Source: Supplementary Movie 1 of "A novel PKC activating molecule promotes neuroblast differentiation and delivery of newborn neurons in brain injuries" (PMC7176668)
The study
The authors test whether a plant-derived diterpene, EOF2, acts through protein kinase C (PKC) on growth factor release, and what it does to neural progenitors in culture and in injured mouse brain.

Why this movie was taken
It belongs to the live test of neuregulin 1 (NRG1) release. Serum-starved HEK293T cells express NRG1 with mCherry on its extracellular (N-terminal) part and GFP on its intracellular (C-terminal) end, so cutting off and releasing the ectodomain should lower mCherry relative to GFP. By its order in the text, this is the condition given only vehicle (diluent), without EOF2 or inhibitors; no label in the frames confirms this. Single panel: a computed mCherry/GFP ratio image in pseudocolour, on a scale running between red and blue (which end is high is not stated in the text); areas outside the cells are black. Widefield inverted microscope, 40x air objective, one image per minute, about 3 h. No clock or scale bar is visible in the frames.

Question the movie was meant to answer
Does the mCherry/GFP ratio in these cells change over time, and if so when and where?

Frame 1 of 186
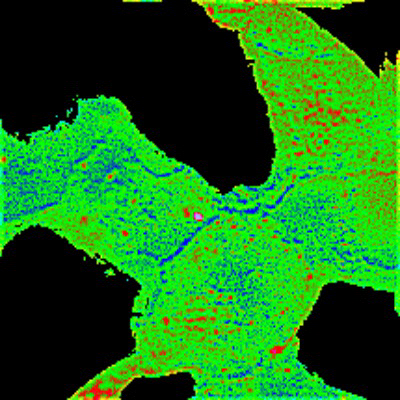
These are serum-starved HEK293T cells, spread and touching in a small patch, each making NRG1 as a membrane-spanning precursor. The precursor travels through the ER and Golgi to the plasma membrane, where, as known from other work, metalloproteases such as ADAM17 cut it just outside the membrane. This frees the EGF-like ectodomain to activate ErbB receptors on nearby cells, and PKC activation strongly promotes the cut (PMC4929465). Here the ectodomain carries mCherry and the cytoplasmic tail GFP, so net shedding should lower the ratio. Starvation removes serum factors that could drive cleavage, and this run, probably vehicle only, tests how stable the ratio is without stimulation.

At the start, most of the cell area holds a mid-scale ratio, but the cells are not uniform. Small puncta and short streaks, densest in the upper right cell and the lower middle of the patch, lie toward one end of the scale, while thin lines along apparent cell-cell borders lie toward the other. With a very similar NRG1 reporter in HEK293T cells, mCherry-only dots are acidic endosomal compartments where GFP is quenched, and bafilomycin abolishes them (PMC4929465). The puncta are probably the same, which would make the punctate end high. The border lines may be membrane holding more tail than ectodomain, but opposite-facing cell edges lean opposite ways, so a slight offset between the channels could also draw them. One frame gives only the baseline, so these differences are not yet evidence of release.

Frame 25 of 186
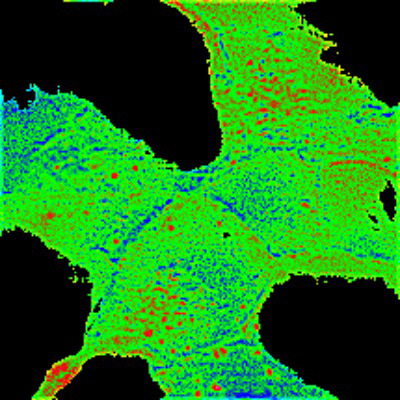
Over these roughly 24 minutes most cells keep their mid-scale mCherry/GFP ratio, with no lasting patch-wide shift toward either end. That fits slow basal cleavage, or cleavage balanced by newly delivered NRG1; the ratio cannot separate the two. A large beyond-scale body, perhaps a rounded or floating cell, passes the outer edge of the upper right cell at about 14 to 19 minutes. The whole patch also flicks toward the punctate end for single minutes at about 18 and 21 minutes, then recovers at once, which is too fast for NRG1 turnover and probably comes from background or illumination.

The puncta in the upper right and lower middle cells change position while staying densest in the same areas, as expected of moving vesicles, and one beyond-scale punctum runs along the border between the left and lower middle cells. That border's line persists, paler only briefly. A new arc toward the punctate end appears in the right cell by mid-interval and persists, probably a change in contact or overlap. The cell at the bottom starts to lean toward the border-like end in the last few minutes.

A gap opens in the lower middle cell early on and almost closes again. The cell may have thinned there, or dim signal may have dropped below the mask.

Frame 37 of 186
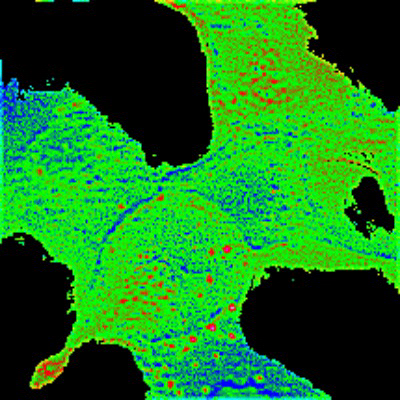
Most of the patch still holds its mid-scale mCherry/GFP ratio at about 36 minutes, but one cell departs from it: the cell at the bottom slides steadily toward the border-like end, reaching roughly a third of the way from mid-scale. If the punctate end is high, this could be basal NRG1 shedding outrunning delivery in that cell; weak signal, background or unequal bleaching could look the same.

Traffic inside the cells also changes. In the lower middle cell, puncta gather near the free edge facing the right cell, merge into irregular clumps for several minutes, then spread out as separate, rounder spots. Some reach values beyond the main punctate tone. This is probably endosomes or lysosomes moving and docking, with mCherry outlasting GFP.

The line along the border between the left and lower middle cells fades in places, then returns as a continuous arc, so the contact was probably kept. The neck of the lower middle cell's process thins until its bulb looks cut off at about 29 to 30 minutes, then reads as continuous again.

The gap in the right cell widens within about two minutes and then persists, while the one in the lower middle cell briefly reopens and closes. Both probably mark thin cytoplasm or signal below the mask, not ratio change.

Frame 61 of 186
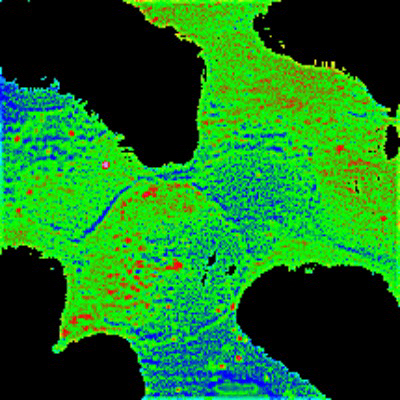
The cells are reshaping and moving vesicles, while most of the patch keeps its mid-scale mCherry/GFP ratio at about an hour. This still argues against strong general NRG1 shedding. The cell at the bottom is the exception: it moves further toward the border-like end, now nearly halfway from mid-scale, as slow ectodomain loss in that cell would do if the punctate end is high. Fading or weak signal remains possible. A rounded mid-scale body within it, perhaps its nucleus, is ringed by a strongly border-like line.

The lower middle cell pulls in its bulb-tipped process, fastest about 8 to 16 minutes into the interval, leaving a short spike with punctate-end signal at its base. Actomyosin contraction probably drives this, carrying vesicles inward. Other puncta collect beneath its border with the left cell, while those in the upper right cell become less distinct, so vesicle redistribution differs between cells.

The right cell's gap shrinks and almost closes, probably as cytoplasm spreads back over it. Another opens near that cell's outer edge.

The central area drifts slightly toward the border-like end, against an upper right cell that holds steady. This could be modest local ectodomain loss, but changing cell thickness or overlap could do the same.

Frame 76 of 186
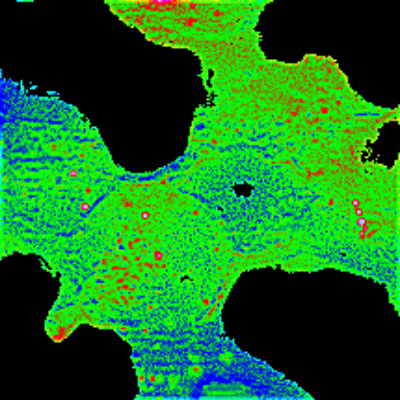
The cells are concentrating high-contrast cargo into fewer, rounder compartments. In the right cell, punctate-end spots appear within about five minutes and persist as a short chain, with cores beyond the main punctate tone. Similar round spots move through the left and lower middle cells. These are probably late endosomes or lysosomes, where acidity would quench GFP and spare mCherry; they need not mean ectodomain shedding.

Much of the patch stays mid-scale at about 75 minutes, but the left cell joins the bottom one in leaning toward the border-like end. Its body shifts a little and its upper margin more, reaching nearly halfway from mid-scale. The upper right cell does not follow, so this is no synchronous release. Basal ectodomain loss differing between cells could explain it, as could fading signal.

The lower middle cell widens its retracted spike into a blunt lobe, and punctate-end cargo moves out to the tip. The tip hardly advances, and draws back late on, so the process refills and does not regrow.

The right cell's outer gap shrinks, then reopens much wider late on, probably as its thin edge withdraws. The central area's border-like signal fluctuates and partly recedes as a new gap opens there in the last few minutes, which favours changing thickness or low signal over local ectodomain loss.

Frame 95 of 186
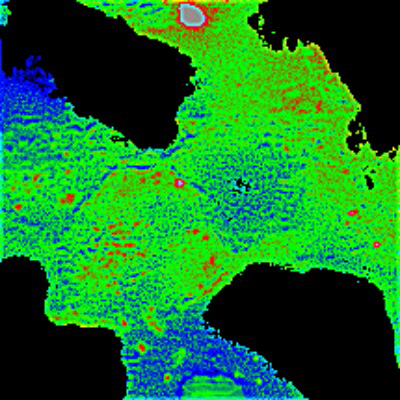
The cells are remodelling their free edges while much of the patch keeps its mid-scale mCherry/GFP ratio, so at about 95 minutes there is still no general shedding. The cell at the bottom now sits about halfway from mid-scale to the border-like end.

The left cell gains a ragged veil near the border-like end. It appears within a single minute, about 11 minutes into the interval, then trims back but leaves a strongly border-like margin. Such a sudden arrival suggests a thin lamellipodium whose weak signal crosses the mask, more than fast protrusion, so its ratio is unreliable. The left and lower middle cells also creep into the open space above them, and the blunt lobe flattens into a corner.

The right cell's outer gap opens to the outside within three minutes as its thin bridge is lost. Its chain of spots disperses, so that arrangement was transient.

In the top cell, a large compartment comes into view and enlarges, its core beyond the main scale. It could be a swollen lysosome, or a rounded cell or debris on top.

The central border-like area endures although its gap flickers; it may overlie a nucleus, where membrane-bound NRG1 is scarce.

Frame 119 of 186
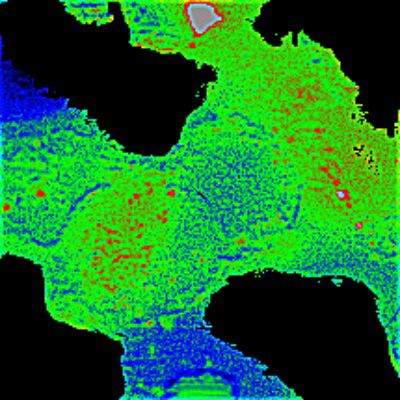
The cells mainly redistribute vesicles and remodel contacts; most of the patch stays mid-scale, so at nearly two hours there is still no general NRG1 shedding. The bottom cell and the left cell's upper margin keep sliding toward the border-like end, the margin most steeply; both could be local ectodomain loss, or thin, weak signal.

In the lower middle cell, punctate-end cargo gathers further at the free edge facing the right cell, densest at about 6 minutes, then fades there between about 12 and 18 minutes, while puncta become denser in the cell centre. This is probably inward, microtubule-based transport. In the right cell, spots regroup from about 14 minutes into a chain with a core beyond the main scale, and the surrounding cytoplasm leans further toward the punctate end.

The central gap opens, peaks around 12 minutes and then closes to slits, yet the area around it stays border-like, and by about 10 to 14 minutes a curved line bounds it on the right cell's side. That weakens my nucleus suggestion: it may be a separate, thin cell with its own ratio, or an overlap zone. Cell-specific ectodomain loss remains possible, but unproven.

The top cell's thin edge splits, leaving a detached-looking patch, probably by retraction.

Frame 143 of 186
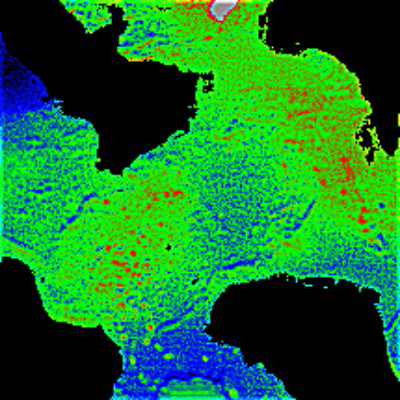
The cells are remodelling contacts and vesicles, while most of the patch stays mid-scale, so at about 2 h 23 min there is still no general NRG1 shedding. The free edge over the junction of the left and lower middle cells draws inward from about 12 minutes, forming a narrow notch, probably by local actomyosin pulling on that contact. The central margin beside it spreads outward.

The right cell's beyond-scale cores fade to ordinary puncta by about 12 minutes, but the chain of spots continues, so these extreme values are transient. Its outer gap closes around then, reopens and breaks through to the outside. The cell below, near the border-like end throughout, holds more distinct round spots of mid-scale or higher ratio, probably vesicles arriving or becoming resolved.

The central slits close, yet the area stays border-like and its bounding lines lengthen. That favours a separate or overlapping cell with its own ratio over a weak-signal effect; neither shows new ectodomain release.

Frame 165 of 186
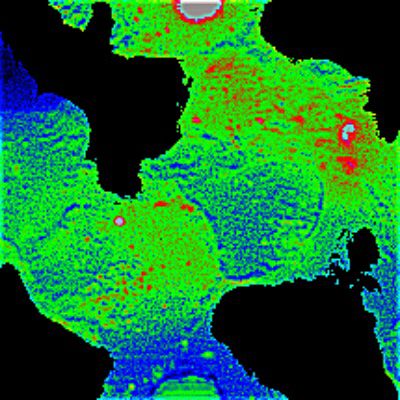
The cells are pulling back free edges and clustering cargo, while most of the patch remains mid-scale, so at about 2 h 45 min there is still no general NRG1 shedding. The bottom cell stays about two thirds of the way toward the border-like end. The right cell's spots regain beyond-scale cores within four minutes, align and merge into a rod by about 8 to 11 minutes, then become compact bodies displaced toward its upper part. This probably reflects lysosomes clustering or fusing. The upper right cell gains puncta, roughly doubling its area at the punctate end; if that end is high, this is opposite to shedding. A broad punctate-end flush over that cell at about 17 minutes lasts a single minute and probably marks a bright body passing, not a change in the cell.

The notch between the left and lower middle cells deepens in steps: slits open beneath its floor, then join it, as expected if a thin contact sheet gives way under tension. Nearby, puncta brighten in the lower middle cell and one gains a beyond-scale core. The right cell's lower margin also breaks open from about 15 minutes.

Curved lines now flank the border-like central area on both sides, strengthening the separate-cell reading.

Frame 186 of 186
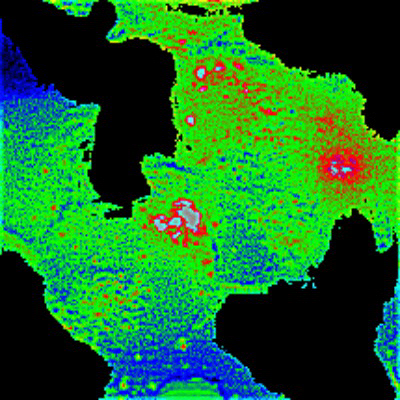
The cells end the run by concentrating cargo at a few sites, and most of the patch is still near mid-scale. Over about 3 h there is no abrupt, patch-wide fall of the kind strong NRG1 shedding should give, only a slow, uneven drift toward the border-like end that is largest in the bottom cell. In the lower middle cell, puncta line up along the border with the central area by about 10 minutes, then merge into a large beyond-scale cluster that compacts beside the notch. Nearby cytoplasm loses its punctate-end lean meanwhile. In the right cell, two bodies join into one focus with a broad halo. Both probably reflect lysosomes gathering, perhaps by dynein-driven transport; in other cells, serum and amino acid withdrawal clusters lysosomes near the nucleus (PMC4893818). Local thickening or dying GFP signal could contribute. New beyond-scale spots also appear in the upper right cell and persist.

The notch briefly lengthens into a deep slit alongside the cluster at about 16 to 17 minutes, then closes almost at once, probably thin cytoplasm dipping below the mask and not a tear.

The central area's outer curved line lasts to about 16 minutes and is gone by 19, and its border-like zone shrinks, weakening the separate-cell reading and favouring changing overlap. The last frame tips the whole patch toward the punctate end, so its apparent further shrinkage there is unsafe. The right cell's lower margin withdraws, leaving a stub, probably by retraction.

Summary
HEK293T cells deliver tagged NRG1 through the secretory pathway to the plasma membrane. In other work with a very similar reporter, PKC activation made metalloproteases release the ectodomain and the mCherry/GFP ratio fell, while solvent-treated cells stayed level (PMC4929465). Over about 185 minutes here, most of the patch stays near mid-scale with a slow, uneven drift toward the border-like end, consistent with little net shedding or with cleavage balanced by new NRG1.

The cells are far from static. The lower middle cell withdraws a bulb-tipped process around 45 minutes; the remaining spike thickens into a blunt lobe by 75 without regrowing, then flattens. The left cell's thin veil appears at about 86 minutes. After 130 minutes, the junction between the left and lower middle cells draws into a deepening notch, probably under actomyosin tension.

Vesicles repeatedly cluster and disperse, and by the end form large beyond-scale foci in the lower middle and right cells. The cell at the bottom shifts toward the border-like end from about 22 minutes and keeps going, to roughly three quarters of the way from mid-scale by the end.

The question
The movie answers this mostly. It shows no synchronous, patch-wide jump, but a slow decline: the average falls by about 9% of the full scale, steepest in the bottom cell (frames 25 to 175) and the left cell's thin upper margin (61 to 119). The left cell's body and the central area drift modestly, the lower middle cell only late, and the upper right cell hardly moves. Single-frame jumps (19, 22, 148, 160, 186) recover at once, except that the last frame has no follow-up, and are not release; in frame 160 and around frames 15 to 20 a bright body passes.

The scale direction can now be inferred. In the next movie of the series, nearly all cells move to the border-like end and the average falls about twice as far; if that is EOF2, as its order suggests, the border-like end is low. The third and fourth movies fall by 7 to 8%, like this one. The drift here is therefore probably basal: slow shedding, unequal bleaching or background. The missing separate channels and unconfirmed treatments prevent a firm choice.

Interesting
1. Punctate cargo gathers into large beyond-scale clusters late in the run, beside the notch and in the right cell (frame 186). In other work, this kind of reporter gives mCherry-only dots in acidic late endosomal compartments, which bafilomycin abolishes (PMC4929465), and serum and amino acid withdrawal clusters lysosomes (PMC4893818). Starved lysosomes gathering is therefore likely, though not shown here. LysoTracker or LAMP1 labelling, bafilomycin and a serum-fed control would test it.

2. Neighbouring cells diverge: the bottom cell falls steadily while the upper right cell stays level (frames 25 to 143), then gains puncta. Cells may differ in NRG1 synthesis, cleavage or expression level, and dim cells are more exposed to background error. The divergence is clear, its cause is not. Separate-channel traces per cell, a metalloprotease inhibitor and an uncleavable NRG1 would test it.

3. The notch deepens where slits open along a cell contact (frames 143 to 186), while cargo clusters nearby. Contact loss and vesicle positioning may share a cytoskeletal cause, such as centrosome reorientation. The coincidence is clear; a link is speculative. Imaging actin, cadherin and centrosomes, with myosin or dynein inhibition, would test it.

